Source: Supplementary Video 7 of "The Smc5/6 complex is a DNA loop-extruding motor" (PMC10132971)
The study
The authors purify Smc5/6 from budding yeast (Saccharomyces cerevisiae) and watch single complexes act on single DNA molecules by fluorescence microscopy, comparing complexes with and without the subunits Nse5 and Nse6. No cells are filmed.

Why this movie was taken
It tests how the complex with all eight subunits holds DNA. A 48.5-kb lambda DNA is tethered to glass at both ends. Smc5/6 (2 nM, Alexa 647 on Nse2) was incubated with it for 1 h in buffer with ATP, then 1 M NaCl buffer was flowed in. DNA is stained with Sytox Orange (cyan). Smc5/6 is labelled in red lettering; late frames use a blue-to-yellow scale, presumably Smc5/6 brightness. White outlines and text are the authors' annotations. The Smc5/6 laser was on only for short intervals to limit bleaching. The clock runs to 568.6 s; frame spacing is not stated. The caption mentions 15 min in high salt, which does not obviously match the clock. Scale bar 2 µm.

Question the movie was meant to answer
Does the amount or position of labelled Smc5/6 on the DNA change in high salt, and if so how?

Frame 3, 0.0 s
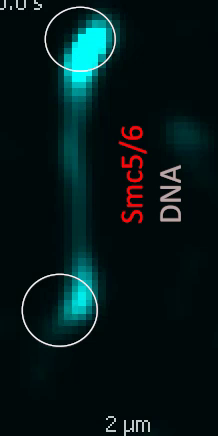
The eight-subunit Smc5/6 complex is an ATPase built on two long coiled-coil proteins, Smc5 and Smc6, whose ATP-binding heads are bridged by Nse4 to form a ring-like enclosure. Nse1 and Nse3 add DNA-binding surface, Nse2 is a SUMO ligase (here carrying the dye), and Nse5 and Nse6 regulate loading and ATP use. In other work, SMC complexes hold DNA both by salt-sensitive charge contacts and by entrapping it, and several reel it into loops. High salt separates the two holding modes: 1 M NaCl should weaken charge contacts, while a closed ring around DNA should stay on and perhaps slide. With both DNA ends tethered, that ring cannot easily slip off an end.

At this moment a single DNA molecule spans the gap between two circled regions, presumably its anchor points. Sytox Orange shows a thin, faint middle and much more DNA per unit length near the ends, especially the upper one. Smc5/6 may have gathered DNA there, but slack DNA coiling or flow-driven pile-up would look similar. No Smc5/6 signal is visible, which says nothing about binding because its laser is probably off, and the frame does not show whether the salt has arrived.

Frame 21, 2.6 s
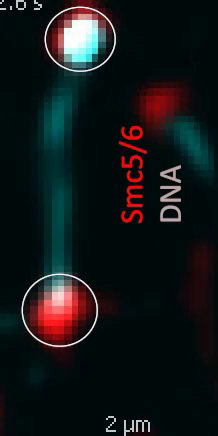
Labelled Smc5/6 is present at both tethered ends of the DNA, with none detectable along the span between them. Its signal comes up across the whole field between 0.4 and 0.6 s, including at spots off this molecule, so this is the laser switching on rather than complexes arriving. At the upper end Smc5/6 overlaps the dense DNA cluster, but at the lower end it is just as strong although the DNA there is mostly only about as dense as along the span. Complexes there may have slid along the DNA to the anchor, or may simply be stuck to the surface.

The span is slack and bends from side to side, probably by thermal motion. Brief dense patches of DNA form and dissolve along it without detectable Smc5/6, so they are more likely fluctuations than loops held by the complex. The lower DNA accumulation I noted earlier also fades, so it was not a stable cluster. Without a view before the salt, retention cannot yet be judged.

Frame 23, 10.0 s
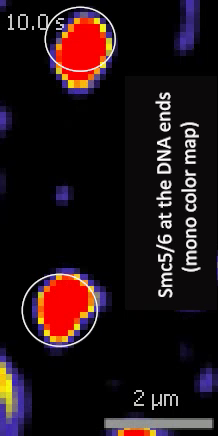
Smc5/6 is still at both ends of the DNA at 10 s, so at least part of this population does not leave within about seven seconds. If 1 M NaCl has already arrived, that fits a hold that resists charge screening, such as DNA trapped inside the ring. Complexes stuck to the glass or to the anchors would look the same, and strong Smc5/6 signal also lies away from this molecule.

The view now shows Smc5/6 alone on a new brightness scale, and both clusters saturate it, so their larger look does not mean more complexes, and a modest loss would be hidden. One very weak spot lies roughly where the span was. It could be a single complex left on the DNA, but similar weak spots occur elsewhere and the DNA is no longer shown. The upper cluster lies slightly toward the span, by about 0.2 µm; drift or a changed crop could explain this, so I would not call it sliding.

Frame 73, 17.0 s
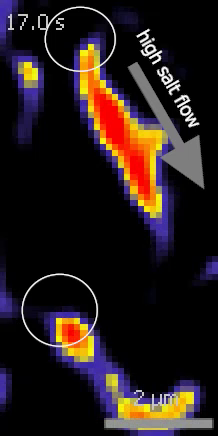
Flow now drags Smc5/6 away from both DNA ends without washing it all off. The two clusters hold their places and their strength until 16.4 s; at 16.6 s faint signal appears just downstream of each, and at 16.8 s both are drawn into streaks of about 2 µm that stay joined to their ends. By 17.0 s, with the high-salt arrow shown, the upper streak is over 3 µm long and points downstream. Freed complexes would disperse, so many are probably still on flexible DNA that drag has pulled out, although sliding along it could contribute. A population stuck to the glass or anchor would not stretch this way, which weakens that explanation at both ends.

The lower streak is intact for only one image: by 17.0 s its bright part has shrunk to a small group about 0.5 µm downstream of the anchor, with a faint trail leading to more signal further down. That trail follows the path of the streak, so it probably lies on this DNA.

The steady signal at 10 s probably preceded the salt, so it is a baseline rather than evidence of salt resistance. Its flatness over more than six seconds of imaging also shows that bleaching is slow. Salt exposure is still too brief to judge retention.

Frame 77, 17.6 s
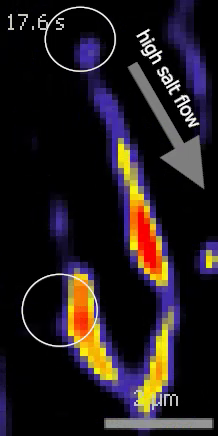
The salt flow has bowed the tethered DNA downstream, and Smc5/6 still marks much of its path. A nearly continuous signal now runs from the upper end through the bright streak to a bend, then back to the lower end, as expected for a flexible molecule held at both ends.

Within 0.6 s the upper end loses most of its Smc5/6, while the front of the bright streak advances about 1.2 µm, roughly 2 µm/s, and its rear follows about as fast or faster. Complexes may slide along the DNA, as loosened but closed rings could, or ride on slack DNA that drag pulls out; without the DNA view these cannot be separated. The streak also narrows, so some loss is possible.

The lower end brightens and lengthens, but weak signal from upstream drifts in just before, so that gain may be passing material. Retention beyond a second or so remains untested.

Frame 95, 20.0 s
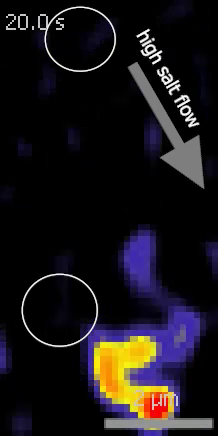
Smc5/6 is now gathering at the downstream bend of the tethered DNA, but part of it is also disappearing. By 18.0 s the lower end has lost most of its signal, so its brightening at 17.6 s was transient, while a saturated cluster appears at the bend. The upper arm's bright patches then fade as material moves down, and by 20.0 s both ends are nearly empty. Over the same interval the total displayed signal fluctuates but falls by roughly two fifths. Bleaching is unlikely to act this fast, because the signal was flat before the flow; salt-driven release is the likelier cause, although signal reaching the image edge and movement out of focus could contribute.

Sliding without release would fit rings that have lost their charge contacts but still enclose the DNA, and could describe the complexes that remain. Slack DNA may collect at the bend too: in another side-flow movie of this study (Supplementary Video 1), DNA seen before a loop forms takes the same bowed shape and is densest at its bend. From 18.8 to 19.6 s signal repeatedly extends back up the lower arm, then the mass folds at 20.0 s, so the DNA or the complexes remain mobile.

About three seconds of flow does not yet show lasting retention.

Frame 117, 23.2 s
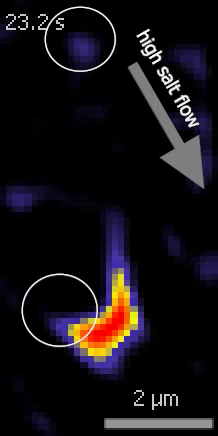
A minority of the Smc5/6 now stays with the downstream part of the tethered DNA as one flexible, mostly connected mass, about six seconds after flow first displaced it. The total displayed signal drops again around 20.6–20.8 s, to no more than a quarter of what showed at 16.8 s, and then stays roughly level to 23.2 s. A fast fall followed by a plateau under the same imaging suggests that salt released most complexes within about four seconds and left a resistant group, rather than that dye bleached; loss of focus or a change of display scale is not excluded. Freed complexes should have been carried off, so the plateau strengthens the case for a salt-resistant hold such as entrapment. The upper end remains nearly empty; its faint spot at 23.2 s is no stronger than background spots.

The mass draws back from the image edge by roughly 1 µm, splits at 21.2–21.4 s and rejoins at 21.6 s, and swings between the lower anchor and the upper arm within about half a second. At 22.0–22.2 s its bright part thins out along both arms and is compact again by 22.4 s with little change in total, so that dimming was spreading, not release.

The bend itself moves this much, so DNA movement must account for part of the redistribution. The retreat could reflect changing drag or DNA recoil; compaction by Smc5/6 is possible but cannot be tested without the DNA view.

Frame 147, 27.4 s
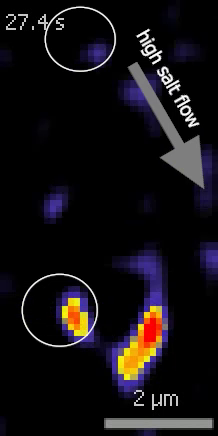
Smc5/6 remains on the downstream part of the tethered DNA about ten seconds after flow displaced it, and the complexes keep redistributing while the total signal stays roughly level. The mass is in two parts at 23.6–23.8 s, joined by 24.0 s, packed well downstream at 24.4 s and into a compact cluster with a tail up the upper arm by 25.2 s, then divides again at 27.2–27.4 s. Separate groups that part and reunite under flow are probably linked by DNA, which fits salt-resistant entrapment, though protein-protein clustering could help hold them.

Weaker patches also appear near the upper end, at 23.8–24.0 s and more clearly at 25.6–25.8 s. After the second, weak signal shows progressively further down the upper arm and nears the main mass by 26.6 s, about 3 µm in under a second if it is the same material. Complexes sliding on the DNA under drag would look like this; a free complex in the flow would probably cross faster, but passing material cannot be excluded.

At 27.4 s one group sits at the lower anchor while the other stays downstream. Complexes may have slid up the lower arm, or slack DNA may have swung back; earlier splits were brief, so this may not last. Saturation still prevents counting.

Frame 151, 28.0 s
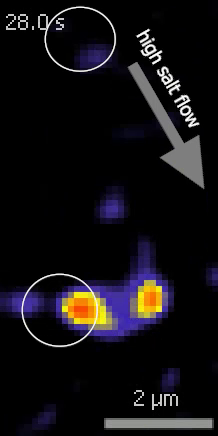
Smc5/6 regroups and divides again while staying with the tethered DNA, and this time much of it moves against the flow. The group at the lower anchor is mostly gone from there by 27.6 s, so that split was brief. By 27.8 s most of the signal is packed into one saturated cluster beside the anchor, having moved back roughly 1 µm within about 0.2 s. By 28.0 s two groups stand about 1.3 µm apart, joined by continuous weaker signal, which supports their being linked by DNA.

Drag alone cannot push complexes upstream, so slack DNA probably swings or recoils as the flow fluctuates, carrying Smc5/6 with it. That makes DNA movement more likely than sliding for these fast shifts, though both may occur. Active compaction is possible, but the cluster reopens at once.

A weak patch near the upper arm brightens at 27.8 s, then fades; it could be a few complexes on the DNA or passing material. Saturation still prevents counting.

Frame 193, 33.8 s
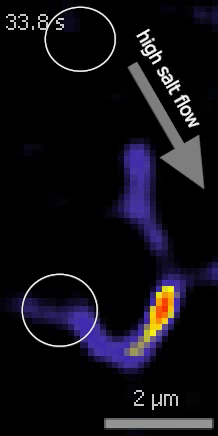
Smc5/6 still stays with the tethered DNA about 16 s after flow displaced it, but late in this interval it goes from a compact mass to a thin arc along much of the DNA's path. Until 31.8 s the main population keeps swinging and reshaping near the lower anchor, ending as one saturated cluster. From 32.0 s weaker signal traces an arc reaching roughly 3 µm up the upper arm and back toward the lower anchor. The arc is not steady: at 33.0 s the downstream part packs briefly into a small saturated cluster, at 33.2 s it divides, and by 33.8 s the arc is drawn out again.

Such continuity fits complexes threaded on one flexible molecule. Slack DNA probably straightened and spread them out, perhaps with some sliding by loosened rings. A patch has occupied the upper arm for most of the time since 30.4 s, shortly after weak patches near the upper end at 29.6–30.2 s, so some complexes may have moved down from there. Either way, the cluster is not permanently compacted DNA.

The total signal is lower from 32.0 s than in the preceding seconds, which could mean spreading, defocus or partial loss; it had been too steady before this for bleaching to be likely. The upper end is again nearly empty, so complexes have not durably returned there.

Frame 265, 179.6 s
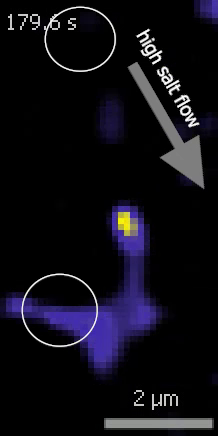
Smc5/6 is still on the tethered DNA at 179.6 s, about 160 s after flow first displaced it. The thin arc seen at 33.8 s was spreading rather than loss: at 34.4 s the complexes are again packed into a saturated cluster by the lower anchor, the total recovers, and until 36.8 s they keep stretching up the upper arm, splitting and rejoining. No images cover 36.8 to 172.8 s, so whether salt flowed throughout is unknown. If it did, this is much stronger evidence for a hold that survives loss of charge contacts, such as DNA entrapment.

The population is now broken into smaller groups. One on the upper arm becomes compact at 173.2 s and then holds its place within about 0.3 µm, and one just beyond the lower anchor, where a weak spot already sat at 28–37 s, barely moves. These may be complexes or DNA stuck to the glass. Between them, Smc5/6 stays mobile: it repeatedly packs and opens, as from a bright cluster beside the lower anchor at 178.0 s to a dim branched shape joined to the upper-arm group by 179.6 s, as expected for complexes on slack, moving DNA.

That last dimming is probably spreading or defocus rather than release. The total displayed signal is less than half of that at 34–37 s, so complexes were lost or bleached during the gap. The upper end remains nearly empty.

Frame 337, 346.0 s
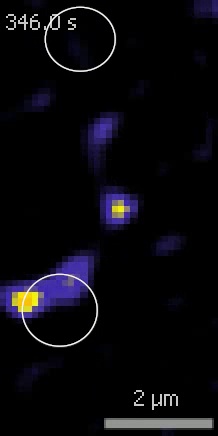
Smc5/6 is still on or beside this DNA at 346.0 s, about 5.5 min after flow first displaced it. The high-salt arrow is now gone, so the flow has probably stopped, although salt may well remain in the chamber. At 189.0 s the mobile complexes still stretched from the group beyond the lower anchor to the anchor's downstream side; at 345.8 s only a thin trail runs straight between the two stationary groups, and by 346.0 s brighter signal lies on the anchor's upstream side. This fits complexes carried on slack DNA that relaxed once drag ended, though no images cover 189.0 to 345.8 s.

Until 189.0 s the mobile population kept spreading and regrouping. Its bright cluster at the lower anchor at 184.8 s supports reading the dimming at 179.6 s as spreading or defocus, not release. The total nevertheless drifts slowly down while the images run, by bleaching or slow loss.

The upper-arm group and the one beyond the lower anchor barely move even with the arrow gone, which strengthens surface sticking as their explanation; the lower one is brighter than at 189.0 s, so it has probably gained complexes. The mobile complexes are therefore the better evidence for DNA entrapment. Weak signal above the upper-arm group may be complexes spreading back along the DNA, but the upper anchor remains nearly empty.

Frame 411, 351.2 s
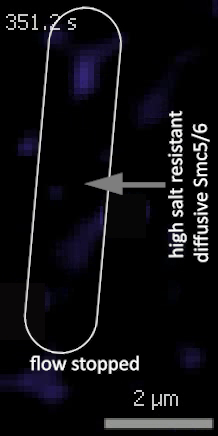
With flow now labelled as stopped, Smc5/6 moves freely along the DNA's path and returns toward the upper end, which had been nearly empty since the salt flow began. At 346.2 s one continuous signal runs from the group beyond the lower anchor past the upper-arm group. By 346.8 s it has gone from the lower anchor and two groups lie in the upper half, one near the upper end. They merge at 347.0–347.4 s, then alternate until 349.4 s between drawn-out streaks and compact clusters, as at 348.6 and 349.2 s, none of which reaches the top of the brightness scale. With no drag driving it, this looks like thermal motion, as expected for closed rings sliding on DNA after losing charge contacts. The nearest earlier signal is 1–2 µm away, and such steps within a few tenths of a second are fast for sliding alone, so slack DNA probably carries the complexes too.

From 349.6 s the cluster gives way to weak patches, and only short-lived ones return by 351.2 s, one of them mid-span at 350.0 s. Spreading or defocus could explain this, but release or bleaching cannot be excluded.

The two nearly stationary groups have not visibly left: dark rectangles, apparently the authors' masks, cover them, and signal still shows at the edges.

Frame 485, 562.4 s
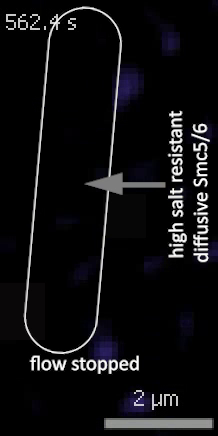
A little Smc5/6 probably still moves along this DNA at about 9 min, but far less is detectable than at 348.6–349.2 s, when it packed into bright clusters. At 351.4 s a compact spot appears mid-span, so the dimming just before was probably spreading or defocus rather than complete release. No images cover 351.4 to 559.0 s.

From 559.8 to 562.0 s the clearest signal appears on and off in the upper half and keeps changing shape: an arc, a compact spot at 560.0 s, a streak across the molecule's axis, almost nothing at 561.0 s, a spot at 561.4 s, then a patch about 2 µm long. This fits complexes on slack, fluctuating DNA, as salt-resistant rings could be. By 562.4 s the span is nearly empty, with one weak patch at its upper edge.

Signal within the molecule's outline averages only about three times that outside it, where similar patches drift freely, so some of these could be free complexes, and without the DNA view they cannot be separated. Signal beside the masked, stationary groups also fades intermittently; bleaching may contribute to the overall loss, alongside real release.

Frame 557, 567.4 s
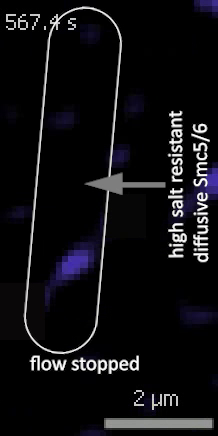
Some Smc5/6 is still mobile on this DNA more than nine minutes after flow first displaced it, but it shows clearly only near the end of this interval. From 562.6 to 565.6 s weak streaks and patches come and go, as at 562.8, 564.0 and 565.2 s, but they are no stronger than those passing outside the molecule, so they are not evidence of bound complexes. Then a compact group appears by the masked lower group at 565.8 s, is drawn out at 566.2 s into a streak reaching toward the masked upper group, and is compact again at 566.6 s, at about half of the brightness scale. By 567.0 s it has left the lower mask, leaving only a faint arc near the upper one, and by 567.4 s a stretched, dimmer group lies roughly 0.8 µm back up the span.

At 567.4 s faint signal extends from this group toward both masked, stationary groups. That fits complexes on a DNA segment running between two held points, and is hard to explain by a freely drifting aggregate. The spread-and-regroup behaviour without flow fits closed rings on slack, thermally moving DNA, with some sliding. Complexes may have been hidden behind the mask or out of focus while the span looked empty. The visible group is weaker than at 349 s, so some loss is likely, but masks prevent measuring it.

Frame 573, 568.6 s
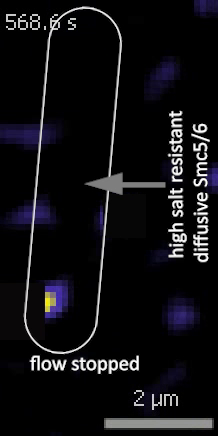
Smc5/6 is still held beside this DNA, and still mobile, as the movie ends about 9 min after flow first displaced it. Until 567.8 s the mobile group lies stretched between the two masked, stationary groups. By 568.0 s it has dropped roughly 0.7 µm to the lower one, and it stays there, dimming and lengthening upward at 568.2 s and brightening against the mask at 568.6 s to about half of the brightness scale. A move that fast, without flow, suggests slack DNA swinging with its complexes more than sliding alone. The brightening is probably regrouping or refocusing, not new binding, and the mask may hide part of the group.

Weak patches crossing the molecule's edge at 568.6 s appear within one or two images, so they may be free complexes passing by.

Overall, salt flow changed both how much Smc5/6 is seen and where it sits: most signal disappeared within about four seconds of the first displacement, and a minority survived as a mobile population. That supports salt-resistant DNA entrapment of the survivors, but the clipped starting level, masks, gaps and later bleaching prevent an exact retained fraction.

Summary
Smc5/6 can hold DNA through charge contacts, which 1 M NaCl should weaken, and by enclosing it in a ring. Sliding rings would be confined by the tethered ends. At 0.0 s only the DNA is shown, dense toward the upper end. From 0.6 s Smc5/6 marks both ends but not the slack span. At 16.8 s salt flow pulls both groups into streaks, and at 17.6 s Smc5/6 traces the bowed molecule. By 20.0 s both ends are nearly empty; part of the signal has gathered downstream and part has gone. The remainder splits and rejoins repeatedly until 36.8 s, carried by swinging DNA and probably also sliding.

Less Smc5/6 remains at 172.8–189.0 s and at 346.0 s. After flow stops, a mobile population returns to the upper half (346.8–349.4 s). At 562.6–565.6 s signal on the molecule is no stronger than background, but a mobile group shows again near the lower mask from 565.8 s to the end. Long gaps hide much of the intervening time.

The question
Both amount and position change. Displayed signal falls by at least three quarters between 16.8 and 20.8 s, then stays roughly level to 36.8 s apart from a dip at 32–34 s. It was also flat before flow, so bleaching does not explain the fast fall; release by salt probably does, though defocus or a display change is not excluded. Later losses, to less than half by 172.8 s, could be bleaching or slow release.

Position changes from the ends (16.6–20.0 s) to a mobile group that stays without flow (348.6, 566.6–567.4 s). This supports salt-resistant holding, probably entrapment with diffusion, as the authors' label says. In bulk, the eight-subunit complex kept plasmid through 1 M NaCl only with Nse5/6, ATP and circular DNA (PMC8327961). On doubly tethered DNA, flow at lower salt pushed Smc5/6 downstream without dissociation (PMC9756111). This movie does not separate sliding from DNA motion, because DNA is not shown after salt. Just over nine minutes are shown after displacement, not fifteen.

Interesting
1. Two sites gain Smc5/6 and stop moving. A weak spot beyond the lower anchor keeps its place from about 28 s and is brighter at 346.0 s; the upper-arm group is fixed by 173.2 s. Mobile complexes, or DNA carrying them, were probably captured by the glass. Moderately sure; test with different surface passivation and simultaneous DNA imaging.

2. Mobile complexes often travel as groups, even without flow (348.6, 566.6 s). Slack DNA could bring separate rings together, or complexes could associate: Smc5/6 oligomers merge and separate on DNA at 250 mM NaCl (PMC9756111). Confidence in association here is low. Two-colour Smc5/6 at low density on stretched DNA would show whether complexes move together.

3. Before flow, Smc5/6 overlaps dense DNA at the upper end, then drains away within seconds. It may have compacted DNA there in a salt-sensitive way, but coiled slack is equally plausible. Low confidence; image DNA throughout, without ATP or with ATPase mutants, and compare high-salt with low-salt flow, which would also show how much of the early loss is due to salt.

